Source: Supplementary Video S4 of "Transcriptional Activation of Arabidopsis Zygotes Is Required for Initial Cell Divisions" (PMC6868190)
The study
The authors immunostain Arabidopsis thaliana ovules and seeds for marks of transcription, and film embryos inside cultured seeds, with or without inhibitors, to test whether active transcription matters for the first embryonic divisions.

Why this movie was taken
It is a control for the culture and imaging system. Isolated seeds (Col-0 background) were cultured in N5T medium (Nitsch medium with 5% trehalose) with 100 µM flavopiridol, a kinase inhibitor, for comparison with seeds in N5T alone. The WOX2 promoter, embryo-specific, drives H2B-GFP (green, nuclei) and tdTomato-RCI2b (red, plasma membrane). Single panel; spinning-disc images, each a maximum projection of 10 planes 1 µm apart, with contrast adjusted per channel. The printed clock (hours:minutes after incubation) runs from 01:00 to 19:00; 37 frames, so about 30 min apart. Scale bar 50 µm.

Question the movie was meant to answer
Do the embryo's cells divide during culture with flavopiridol, and if so, when and which ones?

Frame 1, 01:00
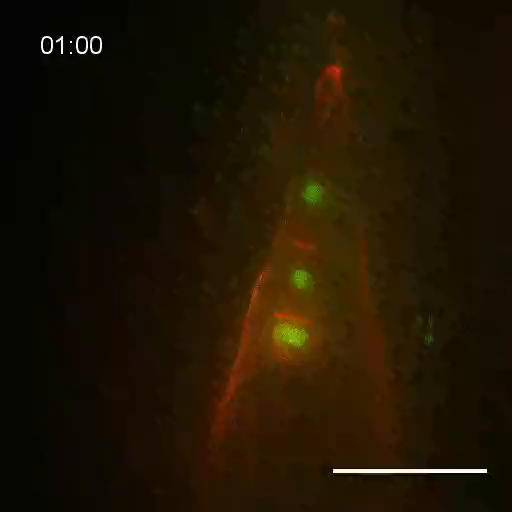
This is a very young Arabidopsis embryo inside a cultured seed. It is a short file of cells anchored at the micropylar tip and projecting into the endosperm cavity. Normally the zygote elongates and divides asymmetrically: its small apical daughter builds most of the embryo by oriented divisions, while its long basal daughter divides transversely into the suspensor, which anchors and feeds the embryo. H2B-GFP marks chromatin, so mitosis should appear as condensation and separation into two nuclei, and RCI2b as a new membrane between them.

Flavopiridol inhibits cyclin-dependent kinases. In other systems these include the kinases that release RNA polymerase II into elongation and, at sufficient doses, those that drive the cell cycle, so an arrest alone would not tell which was hit.

After one hour the suspensor has at least two cells, each with a round nucleus, separated by a cross-membrane; a second membrane sets off the embryo proper. There, H2B-GFP is brighter and about 11 µm wide, nearly twice a suspensor nucleus. It may be one large apical nucleus or two overlapping daughters in projection, as I cannot see a membrane between them. No nucleus is clearly in mitosis. The long flanking lines probably mark the surrounding seed tissue or embryo-sac boundary.

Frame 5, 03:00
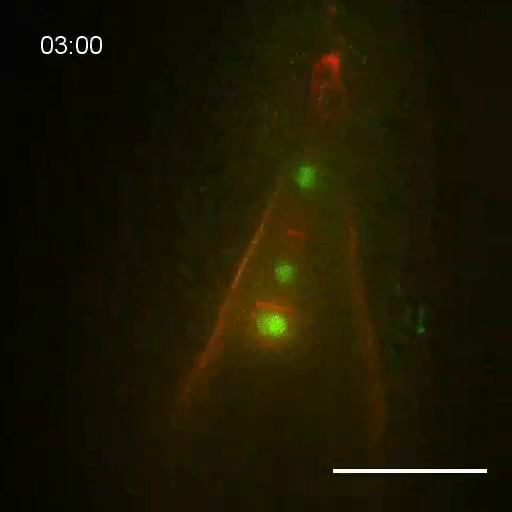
All the embryo's cells remain in interphase. Neither suspensor cell divides over these two hours: each keeps one compact, round nucleus, and the same two cross-membranes persist with no new one. The nucleus of the suspensor cell next to the embryo proper moves about 4 µm toward its apical wall by 01:30 and drifts part of the way back by 03:00. The cell's two end membranes keep their spacing to within about 1 µm, so this is probably a small migration within the cell, as plant nuclei are moved by the cytoskeleton, rather than tilting.

In the embryo proper, the broad H2B-GFP oval already has unequal halves by 02:30, and at 03:00 it reads as a bright round body overlapping a dimmer one, each about 6–7 µm across, close to the size of a suspensor nucleus. Two overlapping interphase daughters of an apical cell that had already divided fit this better than one large nucleus, although I see no membrane between them. The overlap deepens as the whole embryo shifts, so a slight roll of the embryo explains the rounder, brighter look better than chromatin condensing before mitosis; there is no metaphase plate or separating chromosomes.

Early embryonic cycles usually last many hours, so this quiet does not yet show an inhibitor arrest. Persisting H2B-GFP does not show ongoing transcription either, since histone-bound reporter is long-lived.

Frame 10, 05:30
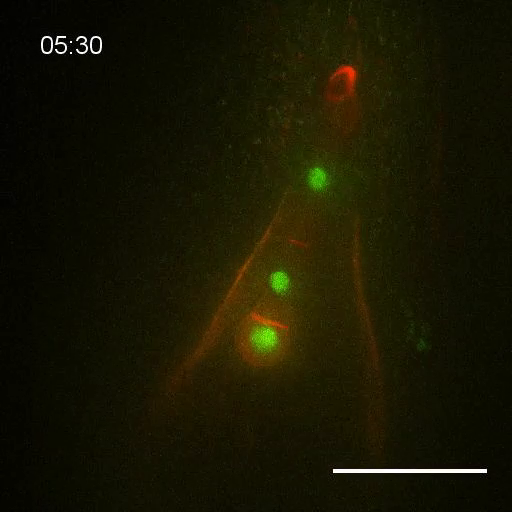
The basal suspensor cell starts carrying its nucleus toward the micropyle, and no cell divides through 05:30. Almost all of this happens between 04:30 and 05:00: the nucleus comes about 5 µm closer to the membrane loop at the micropyle and moves 4–5 µm away from the cell's apical cross-membrane. The loop-to-cross-membrane distance stays constant, so tilt or cell growth is a poor explanation; cytoskeletal or vacuolar transport probably carries it.

The neighbouring suspensor cell grows, its two end membranes moving smoothly from about 25 to 28 µm apart, while its nucleus slips back from its apical wall by 05:30. Growth and nuclear movement argue against cell death under flavopiridol.

The embryo proper shows a rounded RCI2b outline about 17 µm across. Until 04:30 its H2B-GFP is still a bright round body partly covering a dimmer one; by 05:30 they merge into a single rounded mass whose core is only as wide as one of those bodies. One daughter nucleus eclipsing the other as the embryo rolls fits this best, although one undivided apical nucleus remains possible. No plate appears, and no internal membrane can be seen. A slow normal cycle and flavopiridol arrest remain indistinguishable.

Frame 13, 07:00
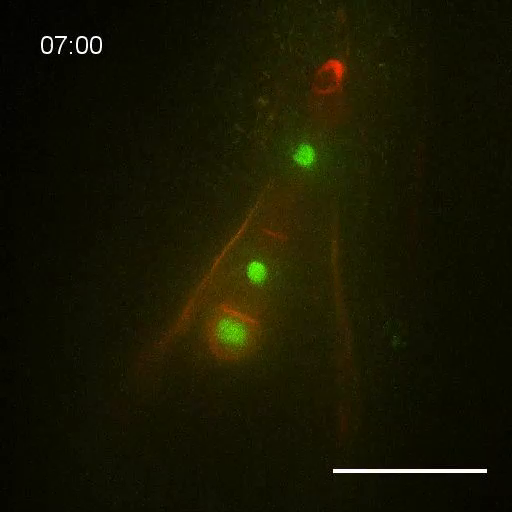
The basal suspensor cell moves its nucleus further toward the micropylar end but does not divide. The nucleus retreats steadily from the cell's apical cross-membrane, from about 22 to 27 µm, and approaches the membrane loop at the micropyle by a similar amount. The distance from that loop to the cross-membrane stays constant, so tilt or cell growth cannot easily explain this. It is probably true migration, at roughly 3.5 µm per hour. In other plant cells, actin, microtubules or an enlarging vacuole reposition nuclei, sometimes ahead of division. Which acts here is a guess, but movement suggests the cell is alive under flavopiridol.

The neighbouring suspensor cell keeps one nucleus and lengthens by under 1 µm, within measurement error. The H2B-GFP of the embryo proper keeps its distance from its basal wall and goes from round to slightly oval at 07:00. Two daughter nuclei beginning to slide out of eclipse as the embryo rolls would do this, and swelling of one nucleus is the alternative. No chromatin condenses or separates and no new membrane appears, so no cell divides.

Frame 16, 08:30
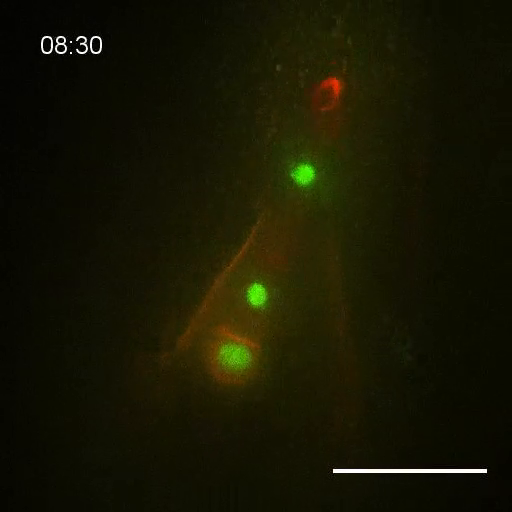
No cell divides, and the basal suspensor cell's nucleus has stopped migrating. It holds its distance from the micropylar membrane loop to within about 1 µm, so the earlier movement was a limited repositioning that has not led into mitosis. Probably the cytoskeleton or vacuole now holds it there.

The neighbouring suspensor cell's nucleus shifts about 2 µm toward the embryo proper by 07:30, then swings back by 3–4 µm at 08:00, ending almost where it began. Both bounding membranes stay nearly still during this wobble, so it may be genuine jostling inside a living cell, but it is too brief and small to read as directed migration.

The H2B-GFP mass of the embryo proper broadens across the axis to about 11 µm, keeping an even texture. Two overlapping interphase nuclei turning slowly into view explain this gradual widening better than chromosome separation, which would be quick and condensed; swelling of one nucleus is less likely. The membrane between the suspensor cells blurs at 08:30 as the whole embryo shifts and the flanking tissue boundary dims, so focus explains this better than wall loss. A slow cycle and flavopiridol arrest still cannot be separated.

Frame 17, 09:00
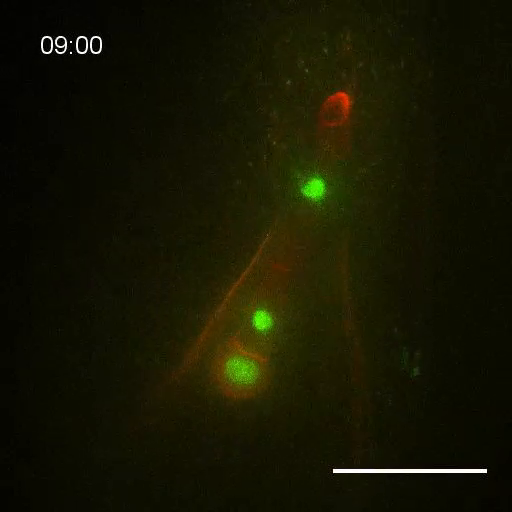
The suspensor cell next to the embryo proper moves its nucleus toward its apical wall again, without dividing. The nucleus comes about 3.5 µm closer to both that membrane and the apical chromatin, while the apical chromatin keeps its spacing from the wall. Whole-embryo drift therefore cannot explain the move, though a small tilt could contribute. It repeats the 07:30 excursion and is larger, so this nucleus is probably being carried back and forth by cytoskeletal strands or a shifting vacuole. Whether it stays there this time would separate jostling from premitotic positioning. Its H2B-GFP remains one compact, rounded mass, with no plate or paired daughters.

The basal nucleus holds its distance from the micropylar loop, and the apical H2B-GFP remains a broad, even oval, probably two overlapping interphase nuclei. The membrane between the suspensor cells is faintly visible again, supporting the focus explanation for its blurring at 08:30. After nine hours in flavopiridol, the cells appear alive, with no division seen.

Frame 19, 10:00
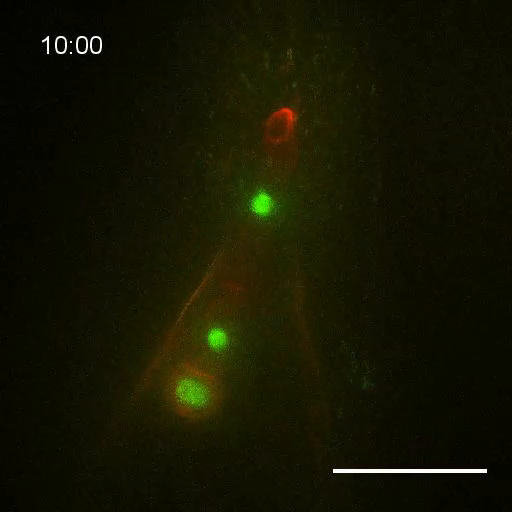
The embryo still shows no division. The suspensor cell next to the embryo proper holds its nucleus where it arrived at 09:00, about 12–13 µm from its apical wall, rather than letting it swing back as after 07:30. That makes random jostling less likely, but its H2B-GFP stays compact and round, so this position has not led to mitosis within an hour. The cytoskeleton or vacuole is probably holding it. The cell itself has lengthened to about 30 µm from about 23 µm at 01:00, while the basal cell kept its length, so cell growth continues without division.

The basal nucleus drifts about 2 µm toward the micropyle by 09:30 and is back by 10:00, so its position is essentially stable. The apical H2B-GFP becomes a slightly more oblique oval, still even and uncondensed, as expected if two overlapping nuclei are turning slowly into view.

In an N5T-only embryo filmed for the same study, which started with a similar layout, the basal cell and both apical cells had divided by 09:30. The quiet here therefore fits a delay or arrest by flavopiridol, although one embryo of each kind cannot exclude a different starting point in the cycle.

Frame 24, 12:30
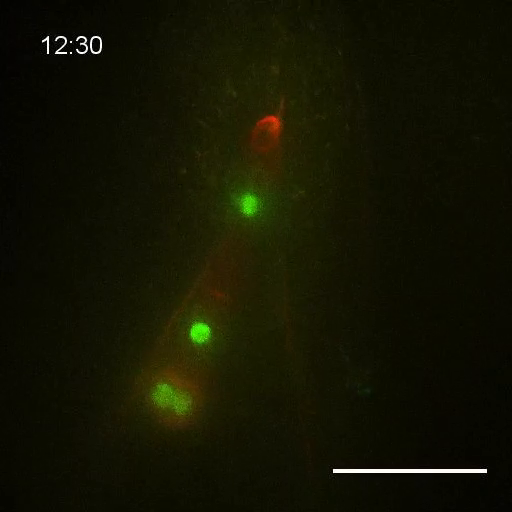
The apical part of the embryo probably holds two interphase nuclei side by side, now turning clearly into view. Its H2B-GFP stretches from an oval about 12 µm long to a bilobed mass of about 14 µm, with a notch already at 10:30, and the centres of the lobes go from about 5 to 6.5 µm apart over the next two hours. The lobes lie almost perpendicular to the embryo's long axis, as expected from the apical cell's normal longitudinal division. No condensed plate or rapid separation appears, and the mass has been broadening for hours, so a slow rotation unmasking older daughters fits better than a new division. In the N5T-only embryo, two overlapping apical nuclei also come apart slowly without condensing for hours before their real mitosis. A single deformed nucleus remains possible, as no membrane is visible between the lobes.

The upper suspensor nucleus moves back about 4 µm from the embryo proper, mostly by 10:30, weakening my idea that it was being held. The basal nucleus shifts about 2 µm micropyleward and stays there. Both remain single, so neither suspensor cell has divided.

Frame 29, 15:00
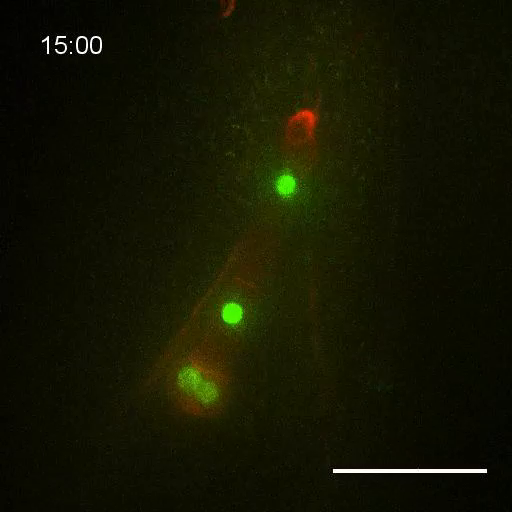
The apical part of the embryo now almost certainly contains two interphase nuclei, because the H2B-GFP lobes resolve into rounded bodies about 7–8 µm across, clearest from 13:30. Their centres stay about 7–8 µm apart to 15:00, with no condensed plate or rapid separation. Their slightly dimmer interiors may be nucleoli, which exclude chromatin. This supports older daughters unmasked by rotation, and makes a single deformed nucleus unlikely, although I still cannot see a membrane between them.

The suspensor cells remain undivided, but both nuclei shift micropyleward, mostly after 14:30. The basal nucleus comes about 4–5 µm closer to the membrane loop, while the loop-to-cross-membrane distance stays nearly constant; the upper nucleus moves about 3 µm away from the apical pair. Cytoskeletal or vacuolar movement probably carries them, though a small tilt may contribute. They look rounder and brighter at 15:00 but have not shrunk or formed plates, so sharper focus explains this better than mitotic condensation. Fourteen hours of filming without a visible mitosis, when the N5T-only embryo had divided in every one of these cells by 11:00, strengthens the case for delay or arrest.

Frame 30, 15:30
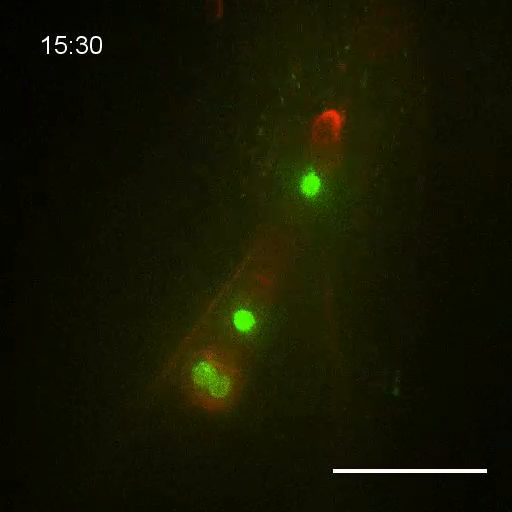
The suspensor cell next to the embryo proper carries its nucleus back toward the embryo proper, reversing the micropyleward shift seen at 15:00, and it still does not divide. The nucleus moves about 3.5 µm away from the cross-membrane behind it and just under 4 µm closer to the apical pair. The distance from that membrane to the pair stays near 36 µm, so neither tilt nor cell growth explains the move well. This repeated to-and-fro suggests reversible cytoskeletal or vacuolar movement in a living cell rather than positioning for mitosis.

The basal nucleus keeps its distance from the micropylar loop but becomes slightly oval, with a faint point toward the micropyle. It could be under tension along a cytoskeletal strand, but one slightly blurred frame cannot show that, and its chromatin has not split.

The two apical nuclei overlap a little more and their centres are no farther apart, as expected of interphase daughters seen at a slightly different angle, not separating chromosomes.

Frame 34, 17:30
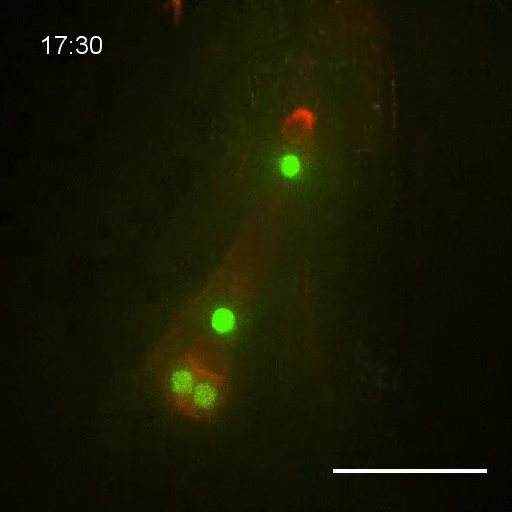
The basal suspensor cell carries its nucleus farther toward the micropyle, again without dividing. The nucleus comes about 6 µm closer to the membrane loop, with a brief backward step at 16:30. Roughly 3.5 µm of this precedes 17:00, while the loop-to-cross-membrane distance stays constant, so migration is likely; a view change may contribute to the rest at 17:30. Cytoskeletal transport or vacuole growth could drive it. The nucleus is round again by 16:00, giving little support to my suggestion of tension along a strand.

The upper suspensor nucleus drops about 5 µm away from the apical pair by 17:00, then returns most of the way at 17:30, continuing its reversible movement.

The apical pair resolves into two round interphase nuclei with a narrow gap from about 16:30. Their centres go from about 6.5 to 8.5 µm apart over two hours, too slowly for anaphase; rotation or slight repositioning of older daughters fits better. A dividing wall remains unseen, and no mitosis appears in any of the embryo's cells.

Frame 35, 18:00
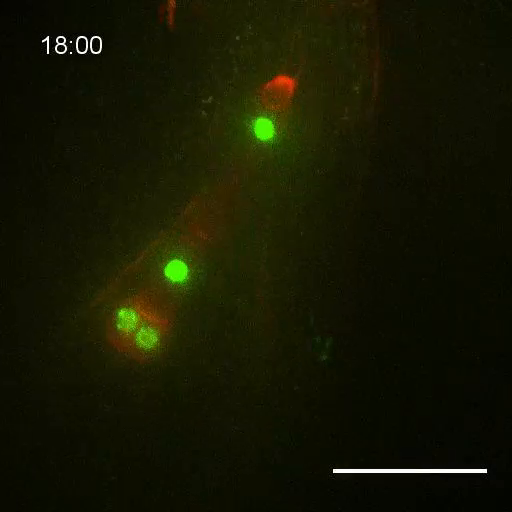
The embryo pivots as a unit, and one apical nucleus may be starting to change. Its H2B-GFP, even at 17:30, now carries a brighter patch at its outer edge, while its sister stays grainy and uniform. Chromatin beginning to condense before mitosis could do this, as could an early step of cell death or a chance brightening; the nucleus keeps its size of about 7 µm.

The embryo's long axis turns by about 9°, and the apical pair turns by a similar amount, with their centres still about 9 µm apart. The apical end swings farther than the micropylar end, as expected of an embryo anchored at its base and surrounded by soft endosperm. Seed growth or settling of the specimen probably moved it, as the flanking tissue shifts too.

The basal nucleus stays about 17 µm from the micropylar loop despite this turn, which makes its approach by 17:30 more likely to be true migration. The upper suspensor nucleus ends about 1 µm nearer the apical pair, no more than the slight overall foreshortening would give.

A membrane still separates the apical nuclei from the suspensor. No cell has completed a division after 17 hours of filming.

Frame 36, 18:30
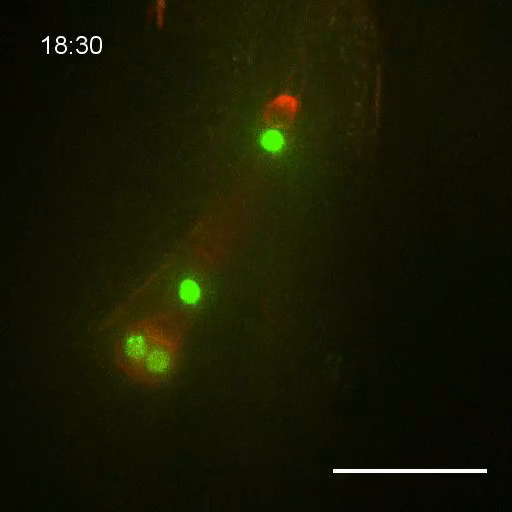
The basal suspensor cell's nucleus probably continues toward the micropyle, still without dividing. It comes about 3 µm closer to the membrane loop, to roughly 14–15 µm, while the distance from the loop to the apical pair stays near 94 µm, so shortening or tilt of the whole embryo is a poor explanation. Its rounded H2B-GFP argues against mitosis, and the same cytoskeletal or vacuolar forces could still be moving it.

The upper suspensor nucleus lies just under 2 µm farther from both the apical pair and the basal nucleus, and turns slightly oval. A small shift or rotation would explain this, as there is no plate or second chromatin mass.

The apical pair stays about 9 µm apart. The bright patch at the outer edge of one nucleus persists from 18:00, which makes chance noise less likely and local chromatin condensation, perhaps early prophase, more so; the nucleus has not shrunk, and its sister remains evenly grainy. The embryo is displaced by 6–8 µm, more at the apical end, and nearby seed material shifts similarly. This points to passive carriage by the seed rather than growth.

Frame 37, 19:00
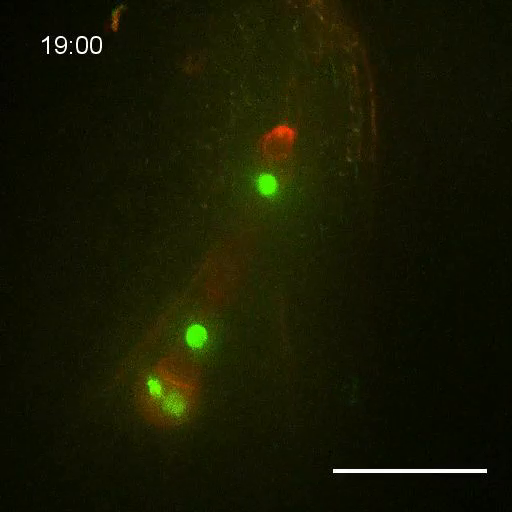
One of the two apical daughter cells has probably entered mitosis, the first strong sign of a division in this embryo under flavopiridol. It is the nucleus that carried a bright edge patch at 18:00 and 18:30. In half an hour its H2B-GFP contracts from about 7 µm across to a brighter, lumpy, elongated body of roughly 4 by 6.5 µm, while its sister stays dimmer and grainy. Focus alone should not shrink and brighten one neighbour so selectively. Condensed chromosomes in prometaphase or metaphase fit best: a metaphase-like plate in the N5T-only embryo's basal cell measures about 4.5 by 6.5 µm. The faint speckled GFP around that plate is not evident here, and this last frame shows neither separating chromosomes nor a new membrane, so pyknosis in a dying cell remains an alternative. The sisters are not synchronous, whereas in the N5T-only embryo both apical nuclei had divided by the same time point, 09:00.

If this is mitosis, the drug has not blocked entry into it in this cell, though it may have slowed the cycle.

Both suspensor cells end undivided. The basal nucleus moves back about 4 µm from the micropylar loop, while the embryo keeps its length near 95 µm, so its migration is reversible.

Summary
A cultured Arabidopsis embryo, with two suspensor cells anchored at the micropyle and an embryo proper at the other end, stayed alive but completed no visible division in flavopiridol. Normally, transverse divisions lengthen the suspensor while oriented divisions build the embryo proper. Here each suspensor cell kept one uncondensed nucleus from 01:00 to 19:00. The cells were not static. The upper suspensor cell lengthened from about 23 to 31 µm, mostly by 10:30, its nucleus moved back and forth, and the basal nucleus migrated toward the micropyle from about 05:00, with pauses and reversals.

The embryo proper probably held two overlapping nuclei from the start: its H2B-GFP looked like a bright body over a dimmer one at 03:00, merged into one round mass by 05:30, then widened slowly, was notched from 10:30 and resolved into two nuclei by 16:30. The slow change without condensed chromatin suggests that rotation eclipsed and then unmasked older daughters, although a brief mitosis between frames is possible. One of these nuclei gained a bright patch at 18:00 and became small, bright and lumpy at 19:00, probably mitotic chromosomes, while its sister stayed in interphase. Flavopiridol inhibits both transcriptional and cell-cycle kinases, so the quiet does not reveal which was limiting.

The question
Largely answered for this embryo. I saw no completed division over 18 hours of filming. Neither suspensor cell divided: two single nuclei are present at 01:00, 07:00, 12:30, 17:30 and 19:00. One of the two apical daughters probably entered mitosis between 18:30 and 19:00, but the movie ends before chromosomes separate or a membrane forms, so pyknosis is not excluded. An unseen apical division before 10:30 is unlikely.

The N5T-only embryo (Supplementary Video S3) starts with a similar layout, yet its apical pair had become four chromatin masses by 09:00, its basal cell went from a plate to two nuclei between 09:00 and 09:30, and its upper suspensor cell divided between 10:30 and 11:00. Those mitoses were easy to see at the same 30-minute sampling. Flavopiridol therefore goes with strong delay or arrest of division, with one probable late entry into mitosis, about ten hours after the untreated apical cells. One embryo per condition, with unknown starting positions in the cycle, cannot prove the cause; replicates are needed.

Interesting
Growth and division came apart: the upper suspensor cell elongated by about a third without dividing, while the basal cell kept its length. In N5T alone, the matching cell also elongated, from about 17 to 21 µm, before dividing. I am fairly confident of the growth, as the two end membranes separated smoothly, though three-dimensional outlines would settle any contribution from tilt.

The basal suspensor nucleus moved from about 41 to as little as 14 µm from the tip of the micropylar membrane loop, ending near 19 µm, without division. The N5T-only basal nucleus also wandered by many micrometres before its mitosis, so this mobility is probably normal rather than caused by the drug. Its cause is unknown; imaging actin, microtubule and tonoplast markers with cytoskeletal drugs would test it.

The suspensor nuclei became brighter and larger, the upper one going from about 5.5 to 8 µm across. The N5T-only upper nucleus also grew and brightened before dividing, to about 7.5 µm. The treated cells may thus have grown and perhaps replicated DNA without entering mitosis, but focus, saturation and contrast adjustment make this a guess; DNA content and raw three-dimensional intensities would help.

Only one apical sister condensed at 19:00. Sisters may differ in cycle timing or drug sensitivity, or one may be dying. I am confident of the difference, moderately so of mitosis. Longer filming at 5-minute intervals with a spindle marker and viability dye, plus washout, would distinguish these.

